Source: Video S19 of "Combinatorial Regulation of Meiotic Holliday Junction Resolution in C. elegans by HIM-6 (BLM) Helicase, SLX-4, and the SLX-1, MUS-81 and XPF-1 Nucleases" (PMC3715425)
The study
The authors use single and combined C. elegans mutants to ask which DNA-cutting enzymes (nucleases), and which helicase, process the DNA joints formed between chromosomes during meiotic recombination. They look at progeny survival, fixed oocyte chromosomes, recombination rates and living embryos.

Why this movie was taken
It belongs to a set of live recordings of wild type, single mutants and double mutants, made to follow chromosomes through meiosis I and II and on to the first zygotic mitosis. This one is the mus-81; xpf-1 double mutant, lacking two nucleases, MUS-81 and XPF-1. A histone H2B-GFP fusion (HIS-11::GFP, label "GFP-Histone") marks chromatin, shown as white on grey. The embryo was dissected out of the mother, mounted on an agarose pad and filmed by widefield fluorescence microscopy; the paper says time-lapse imaging was focused on a single plane. Single panel, one embryo. The printed clock runs from 0' 00" to 33' 40"; the frame count fits one image every 10 s. No scale bar is visible in the first or last frame.

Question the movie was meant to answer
How does the chromatin behave over time in an embryo lacking both nucleases?

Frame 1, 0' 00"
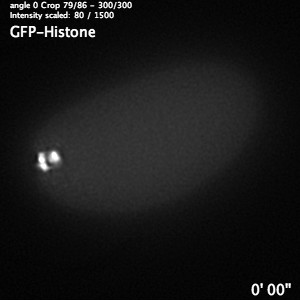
This is a newly fertilised C. elegans egg, a single cell completing female meiosis while its fertilising sperm's chromatin waits, usually at the opposite end. In normal oocytes, crossovers and sister cohesion hold six homologue pairs together as bivalents. A small acentrosomal spindle at the cortex separates homologues in meiosis I and sister chromatids in meiosis II, discarding one set each time into a polar body. The remaining maternal set forms a pronucleus, which meets the paternal one before the first mitosis.

Crossovers arise from DNA joints such as Holliday junctions, which must be cut before chromosomes can part. MUS-81 and XPF-1 are two of several partly redundant nucleases that do this. In other work, mus-81; xpf-1 oocytes carry bivalents whose two bodies are joined by fine DNA bridges (PMC3715453), so the question is whether such chromosomes part cleanly or stay tethered.

HIS-11::GFP now marks condensed chromatin close to the cortex at one pole, presumably the future anterior. A bilobed outer mass and a rounder inner one suit homologues already being pulled apart. They are not the two parallel bars with a dark gap that the wild-type movie shows at this spacing: here histone signal still spans the narrow gap, mostly along one flank. That could be linked or lagging chromatin, or a tilted spindle blurred by widefield focus, and one frame cannot decide. No pronucleus or sperm chromatin is visible in this plane.

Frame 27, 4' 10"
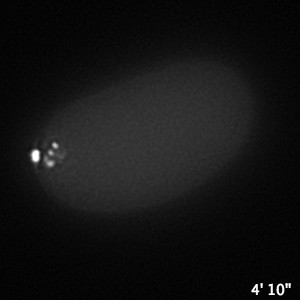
The chromosomes complete a segregation, most likely anaphase I, but they do not part cleanly at first. From 0' 00" to 0' 50" strands and at least one small body bridge the two masses, up to about a third as bright as the sets themselves. As the acentrosomal spindle probably elongates between them, this signal thins to faint streaks while the outer set also drifts out of focus, and by 1' 50" the gap is empty. At matching separations the wild-type and xpf-1 single-mutant movies show a clear gap, so chromatin bridges or lagging pieces are the best reading here, though a tilted spindle could add to it. Bridges in meiosis I, later resolved by backup activities, are reported for embryos lacking both the XPF-1 and MUS-81 pathways (PMC6007928). Histone signal cannot show that a strand is an uncut joint.

The outer set ends as a compact mass at the edge of the cytoplasm, presumably the first polar body; its blurring is probably focus. By 4' 10" the inner set has opened into several small condensed bodies, some close to the polar body, as also happens in wild type. This suits chromosomes loosening before they gather on a second spindle, whereas after anaphase II they should decondense. Bulk segregation succeeds without MUS-81 and XPF-1.

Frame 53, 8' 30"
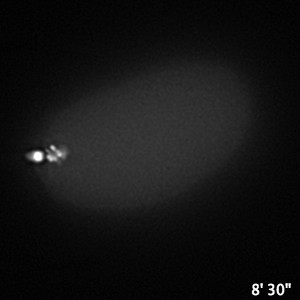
The egg is gathering the chromosomes it kept, most likely for meiosis II, but has not yet divided them. The bodies spread across the cortical cytoplasm at 4' 10" draw into a tighter cluster by about 5' 40". They then shift within it, as expected if spindle microtubules and motors were collecting and turning them. At 8' 30" they still form short, condensed rods rather than a neat plate, suggesting prometaphase II, although a tilted spindle could hide alignment in one plane.

Four further minutes of condensation favour the earlier reading of anaphase I: after anaphase II the set should be starting to decondense into a pronucleus. The presumed first polar body stays outside the cluster, now with a dimmer outward lobe; its blurring near 5' 40" and recovery look like focus. No persistent bridge links it to the retained set. Without MUS-81 and XPF-1, chromosomes can still reassemble here, but sister separation remains untested.

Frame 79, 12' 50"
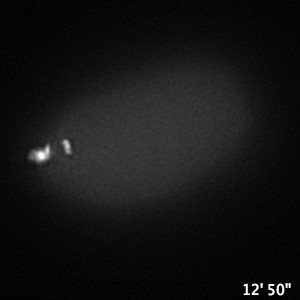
The egg divides its retained chromosomes, most likely separating sisters in anaphase II. The rods form a looser band at 9' 10", and by 10' 00" they have resolved into two parallel plates lying obliquely to the cortex. By 10' 40" one plate faces outward and the other inward, suggesting that the spindle has turned. Their spacing then roughly doubles by 12' 50", probably through spindle elongation after separase cleaves the remaining cohesin. This second split supports calling the earlier division anaphase I.

The outer set now lies against the first polar body, presumably on its way into the second, though a histone marker cannot show that membrane closing. The inner set remains a compact, condensed bar and has not begun forming a pronucleus.

Faint strands link the plates for over a minute, strongest near 11' 40" and fading out by 12' 50". At the same separations the gap is dark in the wild-type and xpf-1 single-mutant movies, so the signal may be residual links between chromosomes, resolved as the spindle lengthens. The outer plate leaves focus from about 11' 50", so its blur probably contributes. Losing MUS-81 and XPF-1 does not block bulk segregation here, but this division looks less clean than in those controls.

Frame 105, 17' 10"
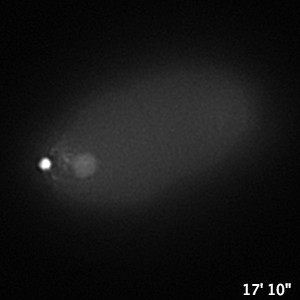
The egg leaves meiosis and turns its retained chromosomes into the maternal pronucleus. The inner bar loosens into a lumpy mass between 14' 20" and 15' 40", then becomes a smooth, round, much dimmer body by 16' 30", slightly larger by 17' 10". Falling CDK1 activity probably lets chromatin decondense while a nuclear envelope seals and imports protein; the same histone then spreads through a larger volume. This onset soon after the second split strongly supports anaphase II.

The outer set separates visibly from the first polar body, then fades into a faint haze beside the pronucleus. It may be decondensing in the second polar body, as usual in C. elegans, or drifting out of focus. The first polar body stays condensed and bright.

A small speck lies between the two sets at 15' 00", barely visible at 15' 40". It could be lagging chromatin or a fragment left by an unresolved joint, but one faint dot in one plane cannot establish this. Its fate is unclear, and the pronucleus rounds up regardless.

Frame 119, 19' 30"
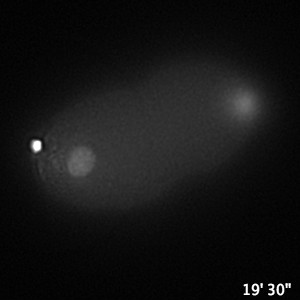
The embryo is now building both pronuclei. The maternal one swells by roughly a tenth or more in diameter and becomes sharper and smoother, as expected if nuclear pores import histone and other proteins while chromatin continues to decondense. It stays near the polar body end and has not begun a clear migration.

At the opposite pole, a diffuse histone signal emerges around 18' 40" and strengthens by 19' 30". This is most likely the paternal pronucleus, which supports calling that end posterior. Its blurred edge suggests that it lies outside the focal plane, so its brightening could reflect movement toward focus as well as histone uptake.

The embryo's sides also draw in slightly near the middle, possibly the start of the actomyosin contractions that normally accompany polarisation, ending in a pseudocleavage furrow.

The first polar body stays condensed; its brief two-lobed look is probably tilt or focus. No separate maternal micronucleus is visible in this plane, so without MUS-81 and XPF-1 the retained chromatin can form one rounded pronucleus, though small fragments could be missed.

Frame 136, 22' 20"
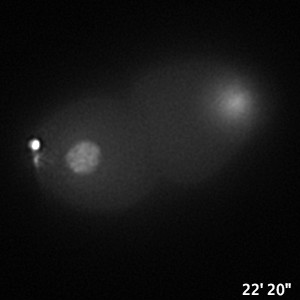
The embryo is polarising while its pronuclei import histone and prepare for mitosis. The sides, only slightly drawn in at 19' 30", now pinch into a clear waist, supporting a pseudocleavage furrow. In other work, this forms where contractile anterior actomyosin meets the relaxed posterior cortex; it later regresses without dividing the cell.

The maternal pronucleus widens by less than a tenth, but its histone signal above the cytoplasm rises by about half and becomes faintly mottled from about 20' 50", probably as imported histone joins replicated DNA and chromosomes begin condensing in prophase. It has barely migrated. The paternal pronucleus brightens and spreads slightly inward, but it remains too defocused to judge its chromatin.

Beside the condensed first polar body, the earlier haze becomes a bright streak and briefly several dots. This is probably second polar body chromatin compacting or returning to focus, so it had not been lost. Its irregular shape and faint inward wisps do not establish fragmentation or a tether from missing MUS-81 and XPF-1.

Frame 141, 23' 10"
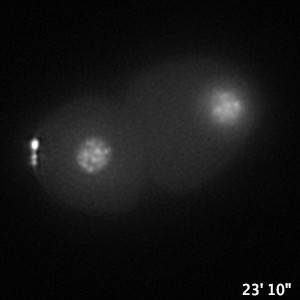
The two pronuclei condense their chromosomes in prophase while the maternal one starts to migrate. Its histone signal, only mottled at 22' 20", sharpens into coarse bright clumps with darker gaps by 23' 10", as expected if condensin is compacting replicated chromosomes inside an intact envelope. The pronucleus also moves away from the polar bodies by about a third of its diameter, probably carried by dynein along microtubules from the sperm-derived centrosomes, neither of which is labelled here.

The paternal pronucleus comes into focus from about 22' 40", confirming the identity inferred earlier. It has a similar size and a clumped texture, so the two pronuclei appear roughly synchronised. It shifts slightly inward, and the pseudocleavage waist persists.

The second polar body chromatin resolves into a couple of dots beside the first. The wisps toward the maternal pronucleus do not persist as a bridge, weakening the case for a tether. Whether the maternal chromosomes are intact will be clearer when they align.

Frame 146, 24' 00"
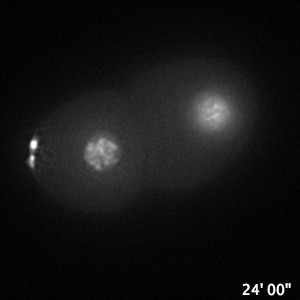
The embryo is bringing its pronuclei together while both compact their chromosomes further in prophase. The maternal clumps of 23' 10" sharpen into short, thick strands with clearer gaps by 24' 00". Linear pieces also appear in the still slightly defocused paternal pronucleus, so the two remain roughly synchronised. The strands still fill round outlines, suggesting that the nuclear envelopes have not yet broken down.

The paternal pronucleus moves inward throughout, by somewhat under half its diameter. The maternal one barely shifts until about 23' 40", then advances by roughly a quarter of its diameter. This suits sperm asters pushing or centring the paternal pronucleus while dynein draws in the maternal one, though microtubules are unlabelled.

The waist becomes shallower, suggesting that the pseudocleavage furrow is starting to relax, as normally happens around pronuclear migration.

The maternal chromatin shows no detached piece or trailing bridge in this plane. Crowded strands cannot be counted, so loss of MUS-81 and XPF-1 could still have left broken or fused chromosomes.

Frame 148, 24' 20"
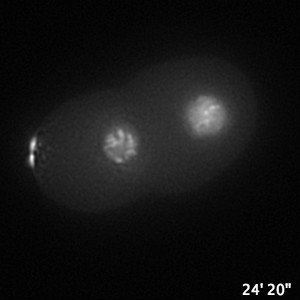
The maternal pronucleus enters its fast run toward the sperm-derived pronucleus. It covers about three-fifths of its diameter in 20 s, with roughly two-thirds of that in the last 10 s, whereas the paternal one edges inward by only about a fifth. The gap between them shrinks by about a third. In other C. elegans embryos, this speed-up follows when microtubules from the paternal centrosomes reach the maternal envelope and dynein there pulls it along them. That is probably happening here, although neither is labelled.

The maternal chromosomes resolve into more separate short rods with clearer spaces, many near the rim, consistent with late prophase condensation beneath the envelope. The round outline and faint histone haze between rods suggest that the envelope still holds. The paternal chromosomes look finer and more diffuse, probably because of focus rather than a lag.

The maternal pronucleus leaves no visible chromatin behind as it accelerates, giving no sign of a tether to the polar bodies despite the missing nucleases. The rods still cannot be counted reliably.

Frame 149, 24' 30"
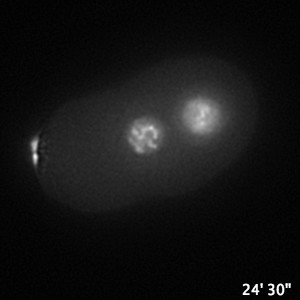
The maternal pronucleus is now in full fast migration. It covers about three-quarters of its diameter in 10 s, nearly twice the distance of the previous interval, and heads almost straight for the paternal pronucleus, which advances only about a seventh of its own. The gap between their edges more than halves. If this embryo is about 50 µm long, as is typical, the maternal speed is roughly 0.6 µm/s. That suits dynein on its envelope walking toward the sperm centrosomes, with more motors probably engaging as it enters denser microtubules.

The maternal chromosomes stay condensed within a round outline, so the envelope probably still holds. Their changed arrangement, including one curved strand, could reflect rolling or a new optical section rather than joined chromosomes. No chromatin trails behind, again giving no sign of a tether despite the missing nucleases.

The waist flattens noticeably, indicating that the pseudocleavage furrow continues to relax.

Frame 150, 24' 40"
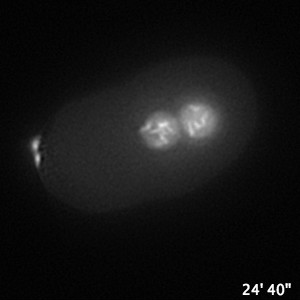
The maternal pronucleus reaches the paternal one, completing most or all of its fast run. It advances by a bit under half its diameter, down from about three-quarters in the previous interval, while the paternal pronucleus again moves inward by about a seventh. Their rims now almost touch, roughly two-thirds of the way toward the posterior, near where pronuclei usually meet in other C. elegans embryos. The slowing suits dynein running out of track near the sperm centrosomes, which probably lie between or beside the pronuclei.

The paternal chromosomes come into focus as short, thick rods like the maternal ones, supporting focus rather than a lag as the cause of their earlier blur. Both sets still lie in round, hazy outlines, so the envelopes probably hold.

One maternal rod now makes a small point at the trailing rim. It may be a chromosome pressing on the envelope, or rotation bringing it into view. A tether pulling from behind is possible, but no thread leads toward the polar bodies, so this cannot be credited to the missing nucleases.

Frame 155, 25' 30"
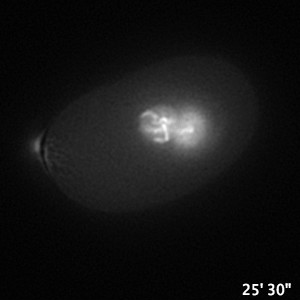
The two pronuclei have met and now press together. Their rims meet by 24' 50", and then the contact flattens as the paternal pronucleus moves toward the anterior by about a third of its diameter. The maternal one stalls, then backs slightly toward the anterior at 25' 30". The pair may be starting to centre, and its axis turns by a net 20 to 25° from 24' 40", forward in uneven steps with back-steps of about 5°. Dynein pulling on microtubules from the paired centrosomes would normally centre and rotate the complex, so this could be the first part of the rotation, although some of the wobble is probably settling after contact.

The maternal chromosomes sharpen into thick, partly curved threads, one tracing the trailing rim. This suggests that the earlier point was a chromosome against the envelope, not a tether. Histone haze still fills both round outlines, so the envelopes probably remain closed in late prophase. The paternal set blurs, probably by leaving focus.

The pseudocleavage waist has almost gone. Some maternal threads seem joined, but overlap could explain this, so fusion from losing MUS-81 and XPF-1 remains unproven.

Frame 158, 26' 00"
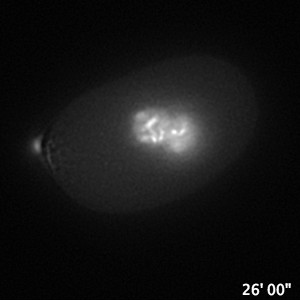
The joined pronuclei are centring together while their chromosomes stay in prophase. Both move toward the anterior by about a quarter of a pronuclear diameter in 30 s, with their contact broad and flat, so the maternal one's slight retreat at 25' 30" was the start of shared movement. For a typical 50 µm egg this is roughly 0.06 µm/s, about a tenth of the fast run. It suits dynein pulling on long astral microtubules to carry the pair and its centrosomes toward the egg's middle; neither is labelled. Their axis tilts only a further 5 to 10°, but in the same direction as before, bringing the turn since first contact to about 30°, so rotation is probably under way alongside centring.

Histone haze still fills both outlines, suggesting closed envelopes. The maternal threads that seemed joined resolve into separate short rods by 25' 40", which weakens the case for fusion without MUS-81 and XPF-1. Rods keep changing pattern every 10 s, probably as the pronuclei roll through the focal plane. Paternal chromosomes reappear as a few bright dots and rods, some perhaps seen end-on, so these dots do not indicate fragments.

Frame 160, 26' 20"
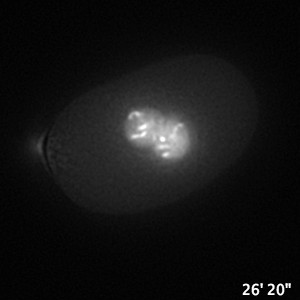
The joined pronuclei have nearly centred and keep rotating. Both move a further fifth to a quarter of a pronuclear diameter in 20 s, bringing the pair's midpoint close to the egg's centre. The paternal one also swings sideways, tilting the pair by about 10° more and increasing its angle to the egg's long axis, so the turn since first contact is now about 40°. Centrosomes normally lie on either side of the contact, so this direction would turn them toward that axis and help set up a lengthwise spindle. The cumulative one-way turn now exceeds any back-and-forth wobble, although the centrosomes are unlabelled.

Histone haze still fills both outlines, so the envelopes probably hold in late prophase. The main maternal rods and a curved chromosome at the anterior rim remain recognisable from 26' 10" to 26' 20", suggesting less rolling. Paternal rods sharpen as they enter focus. Fewer than the normal six chromosomes per pronucleus are resolvable, so loss or fusion without MUS-81 and XPF-1 cannot be judged.

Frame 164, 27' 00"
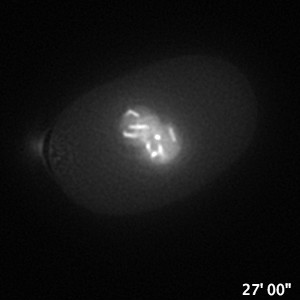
The joined pronuclei go on rotating as they finish centring. Over 40 s the pair turns by roughly 15° in the direction begun at contact, bringing the total since 24' 40" to about 55°. The paternal pronucleus moves at least twice as far as the maternal one, and their midpoint reaches close to the egg's centre. The line joining them now lies nearer to crosswise, which should bring flanking centrosomes toward the long axis. Cortical and cytoplasmic dynein probably supply the torque, though neither it nor the centrosomes are labelled.

The chromosomes sharpen into well-separated rods, but histone haze still fills both outlines, so the envelopes probably hold. The bright paternal dot briefly elongates at 26' 40", supporting a rod seen nearly end-on rather than a fragment. About five paternal bodies are now distinguishable, but only three clear maternal rods, so maternal loss or fusion without MUS-81 and XPF-1 remains unresolved in this plane.

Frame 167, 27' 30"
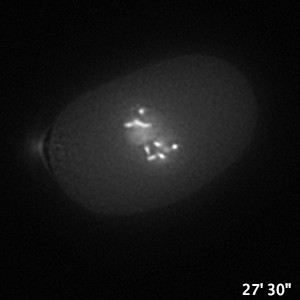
The embryo is entering prometaphase as its pronuclear envelopes become leaky. The free histone haze starts to fall on the paternal side at 27' 10", drops on both by 27' 20", and by 27' 30" has almost gone from the paternal side while a dim patch remains on the maternal side. The cytoplasm brightens slightly, as expected if unbound histone escapes once CDK1 and PLK-1 dismantle pores and lamina. The chromosomes stay bright, which argues against simple focus loss. The wild-type movie also keeps a maternal patch slightly longer, so this order is not special to the mutant; trapped histone or defocused chromosomes could explain it.

The outermost paternal chromosome moves inward, perhaps as spindle microtubules gain access, but there is no plate yet. The pair turns perhaps another 10°, bringing it within about 20° of crosswise.

Five paternal bodies are clear, with a faint possible sixth, close to the normal six. The maternal rods, separate at 27' 10", now meet end to end in a bent line. Because they were apart 20 s earlier, contact or overlap is likelier than fusion from missing MUS-81 and XPF-1.

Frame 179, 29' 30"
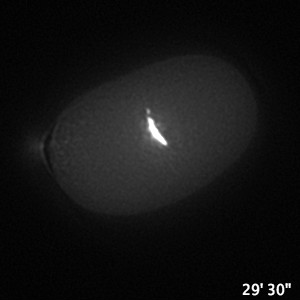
The embryo has built its first mitotic spindle, and both parental chromosome sets now share one metaphase plate. At 28' 10" they still form two loose groups, and the maternal rods that met end to end have regrouped into shorter bodies, further weakening the case for fusion. By 28' 30" each group has flattened into a bar, joined at a narrow neck, and the neck disappears as the plate tightens by 29' 30". Kinetochores along the holocentric chromosomes probably capture microtubules from both poles, with motors and microtubule turnover balancing the forces. The plate lies near the egg's centre and roughly crosswise, implying a nearly lengthwise spindle.

A small dim body stays at the maternal end for the whole minute: clear of the plate at 28' 30", beside it at 29' 00", touching its tip by 29' 20", and standing off again at 29' 30". No such body persists beside the plate in the wild-type and xpf-1 single-mutant movies. It could be a chromosome fragment left without MUS-81 and XPF-1, or a late or defocused chromosome; even fragments can bind microtubules in holocentric worms. Anaphase has not begun.

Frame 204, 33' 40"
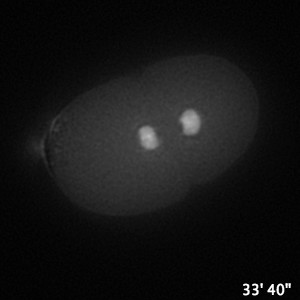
The embryo completes its first anaphase and begins cytokinesis, making an unequal division. The metaphase plate first shifts posteriorly by about 5% of the egg's length between 29' 30" and 30' 10", suggesting stronger pulling on the posterior side of the spindle. Sister sets split by 30' 10", probably after separase cleaves cohesin, then part fastest over the next 40 s, slowing afterward. The posterior set moves first and ends somewhat farther out (about 12% of egg length, against 9% for the anterior one). Furrows then indent both sides posterior of the egg's middle, as expected for a larger AB and a smaller P1, but cleavage is unfinished when the movie ends.

From 33' 00" to 33' 40" both sets swell, dim and round up, probably decondensing inside new envelopes.

The metaphase speck closes onto the plate tip by 29' 50" and is no longer separate at 30' 00". A faint dot then sits between the sets from about 30' 20" to 31' 10", on the same side and nearer the anterior set, and later merges with or fades beside it; a spur trails from the posterior set through 33' 00". The wild-type and two other mutant movies show no such tracked dot. Lagging or fragmented chromatin is plausible here, though poor kinetochore attachment could also explain it. No continuous bridge or separate micronucleus is visible, so bulk segregation succeeds, without excluding subtler damage outside this plane.

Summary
A fertilised *C. elegans* egg discards half its chromosomes twice, then joins the retained maternal set to the sperm's for mitosis. From 0' 00" to 1' 50" the egg most likely completes anaphase I, with chromatin still bridging the two sets until about 0' 50"; the outer set stays condensed at the cortex as the first polar body. The retained chromosomes regroup, then separate from about 10' 00" to 12' 50", presumably as sisters in anaphase II, with faint strands between them near 11' 40".

The inner set decondenses into a round maternal pronucleus by 16' 30", and the paternal one appears posteriorly from 18' 40". Both condense their chromosomes from about 21' to 24'. The maternal pronucleus accelerates near 24' 20" and meets its partner by 24' 50", probably pulled by dynein along sperm-aster microtubules. The joined pair centres and turns steadily by about 55° by 27' 00", and its free histone disperses around 27' 20", suggesting envelope permeabilisation. One metaphase plate forms by 29' 30" and shifts posteriorly. Sisters split by 30' 10", and re-forming nuclei and an incomplete, posteriorly placed furrow are visible at 33' 40".

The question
The movie answers partly. Without MUS-81 and XPF-1, this embryo's chromatin completes both apparent meiotic divisions and first anaphase in bulk, but the meiotic sets part less cleanly than in the wild-type and *xpf-1* single-mutant movies. Strands and small bodies span the meiosis I gap (0' 00" to 0' 50") and fainter ones the meiosis II gap (about 11' 10" to 12' 40"), at separations where those controls show a dark gap. Both clear by 1' 50" and 12' 50". This fits reports of bridges in meiosis I that backup activities later resolve (PMC6007928). The retained set then forms one rounded pronucleus (19' 30") and condenses into rods (24' 20"). Further possible defects are a speck (15' 00"), a small body at the metaphase plate's end (28' 30" to 29' 50"), and a dot and spur in anaphase (30' 20" to 33' 00"). None proves fragmentation or an unresolved joint. One embryo, one plane and a single example of each control cannot show how often this occurs.

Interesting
The second polar body chromatin, a haze at 17' 10", becomes bright dots or streaks as the pronuclei enter prophase (22' 20" to 24' 20"). It might condense on the embryo's mitotic schedule, but refocusing could explain this. Confidence is low; z-stacks with membrane and condensin markers would test it.

Free histone falls on the paternal side about 10 s before the maternal side (27' 10" to 27' 30"). The wild-type movie shows the same order, so it is probably not a mutant effect. The paternal envelope may open first, or defocused maternal chromosomes may mimic retention. Confidence is low to moderate; lamin and nucleoporin markers in several embryos, with z-stacks, would separate these.

The metaphase body lies at the plate's maternal end, and an anaphase dot appears on the same side soon after it joins the plate. Maternal meiotic damage could have yielded a fragment that lags on the mitotic spindle, but its origin is a guess and late kinetochore attachment is an alternative. Confidence is low. Imaging fast z-stacks with a kinetochore marker, comparing wild type and mutants lacking meiotic breaks (*spo-11*), would test dependence on recombination.

